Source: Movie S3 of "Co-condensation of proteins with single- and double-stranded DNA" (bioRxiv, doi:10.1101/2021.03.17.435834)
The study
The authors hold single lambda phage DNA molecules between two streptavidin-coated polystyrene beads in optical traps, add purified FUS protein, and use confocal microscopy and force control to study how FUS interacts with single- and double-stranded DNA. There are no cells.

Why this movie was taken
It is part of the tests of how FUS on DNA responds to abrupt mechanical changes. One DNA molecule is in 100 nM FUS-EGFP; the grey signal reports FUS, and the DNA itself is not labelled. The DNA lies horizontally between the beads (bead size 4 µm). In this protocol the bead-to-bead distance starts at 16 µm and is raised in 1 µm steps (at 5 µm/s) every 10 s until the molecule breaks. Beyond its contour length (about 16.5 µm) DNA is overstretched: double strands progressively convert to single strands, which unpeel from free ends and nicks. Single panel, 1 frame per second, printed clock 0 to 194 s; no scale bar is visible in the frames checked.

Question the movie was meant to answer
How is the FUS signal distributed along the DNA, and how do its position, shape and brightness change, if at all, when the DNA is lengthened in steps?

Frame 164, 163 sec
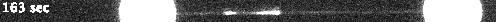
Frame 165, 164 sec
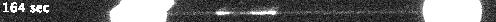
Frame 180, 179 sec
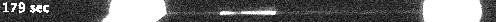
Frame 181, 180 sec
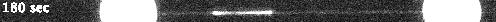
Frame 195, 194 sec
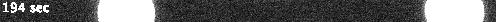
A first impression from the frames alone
The merged FUS cluster contracts while the tether is still loaded, then the tether fails. Seen: after the eleventh pull the two clusters become one by 182 s. With the beads still, the merged cluster shortens from about 6 to 5 µm by 188 s, and the tether is gone at 189 s. Established: if the beads hold opposite strands, meeting peeling fronts should separate the strands and end the tether. Inference: a viscous FUS bridge that alone carried the load should creep longer, not contract. Contraction therefore suggests that a hidden residual duplex or a through-going strand carries the load while slack FUS-coated strand gathers around it. An actively contracting or solid-like bridge would be the more surprising reading. Nearly all the shortening comes from the left edge, so the two halves may not have relaxed equally.

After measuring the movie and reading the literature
Merged FUS cluster shortens on still-tense DNA
In one molecule, after two FUS clusters met on almost fully peeled DNA, the joined cluster shortened by about one micrometre in eight seconds while the DNA stayed tense, which is what one would expect of a sticky droplet gathering on the single strand that the authors had fixed to both beads.

What cannot be tested comes first. There is one molecule, one such hold, no duplex dye, no calibrated force and no FUS-free movie. The event is seen; its mechanism is inferred.

The event is real. The clusters become one by 181-182 s. With still beads, the joined cluster shortens from 6.2 to 5.2 µm by 188 s (1 of 1 hold; 3 of 3 thresholds). The left edge provides about three quarters. Summed fluorescence shows no trend, though some pixels are clipped. At 189 s the beads recoil and all tether signal vanishes in one frame.

The first reader asked why a loaded bridge should contract. The Methods remove most of the puzzle: biotin is on both ends of one strand. Meeting fronts would free the other strand without ending the tether, so a through-going strand is the design, not a hidden element. The stationary-trap bead agrees. It is pulled 1.5-1.9 px on the plateau and 2.45 ± 0.07 px in the last hold, without a drop before failure, although a sag of about 0.1 px is possible. A FUS bridge that alone bore this pull should lengthen.

Contraction is not peculiar to merged clusters. The outer span shrank in 8 of 8 earlier holds at two thresholds. Against a fully ordinary reading, the final left edge is the fastest left edge of the nine holds, and individual edges did not always move inward.

Two supports proved weaker on checking. A length budget that treats only the gap between inner edges as duplex is strikingly constant with standard base lengths (46.8-47.4 kb in 8 of 8 holds). Small changes in those lengths, however, permit from no duplex to about 5 kb inside the final cluster. So a duplex remnant is neither shown nor excluded. In Movie S1, one fused pair stayed on a tether that survived about 27 s longer, but its shortening began before fusion and ended by 63 s, under continuous pulling. S1 shows that fusion need not end a tether; it does not replicate the still-bead contraction.

The preprint already reports in-hold relaxation, citing this movie, attachment after fronts meet at 30 nM FUS or more, and rupture delayed by condensate fusion. Figure 3A stops at 164 s, so this last hold is unplotted in the figures I opened. RPA and SSB condensates on ssDNA are known in papers I opened, without meeting peeling fronts in the passages read.

Best reading, about 80%: a sticky condensate gathers on a continuous, load-bearing strand, which later breaks or detaches. The eight-second interval between merging and failure is one event and shows no cause.

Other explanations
These overlap with the main reading where stated.
Residual duplex of some kb inside the cluster, still peeling (about 35%; compatible with a load-bearing principal strand): allowed by the length budget (0 to about 5 kb) and by a possible small sag in tension. Against: only that the dim gap closed by 181-182 s. Needs a duplex dye; cannot be run.
FUS bridge alone carries the load, as drawn in Figure S3C for nicks in opposite strands (about 7%): for, the paper's example has staged force drops after condensates merge. Against, no drop in the bead proxy, one-frame failure, shortening rather than stretching. One-second sampling could miss a brief stage.
Active or solid-like contraction (under 3%): no energy source; unmerged clusters move similarly, although the final left edge is the fastest seen.
Artefact (about 2%): still beads, 3 of 3 thresholds agree, no repeated frames.
Merging causes failure: no support. 1 of 1 here failed about 8 s after merging, but 1 of 1 in S1 survived about 27 s, and three merged clusters coexist with a living tether in the Figure 4A kymograph.

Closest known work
Nearest: the source preprint 10.1101/2021.03.17.435834 (opened). Same condensates, in-hold relaxation, attachment after fronts meet, principal-strand design. Left as new: only the measurement of one final hold.
PMC13255724 (opened): RPA-ssDNA co-condensates on a two-bead tether; formed after relaxing and restretching, not by meeting peeling fronts, in the passages read.
PMC4652220 (opened): SSB-coated ssDNA condenses within a molecule, seen by TIRF and magnetic tweezers; different protein, no overstretching fronts in the passages read.
PMC4081069 and PMC11624282 (search abstracts only): peeling of short duplexes without a condensing protein; viscous PARP1-DNA condensates. The peer-reviewed version of the source was not found in my searches.

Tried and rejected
Opposite-strand tether: rejected by Methods. Tension loss before failure: not found, though the proxy detects loading and rupture; a small sag remains possible. Contraction unique to merged clusters: rejected, span shrinks in 8 of 8 earlier holds. Length budget as proof that duplex is exhausted: withdrawn after a sensitivity test. S1 as a clean repeat of post-merging contraction: withdrawn, since shortening began before fusion and stops after 63 s. Thickening: not resolved. Piconewton calibration: not possible; trap stiffness for this molecule was not found and edges saturate.

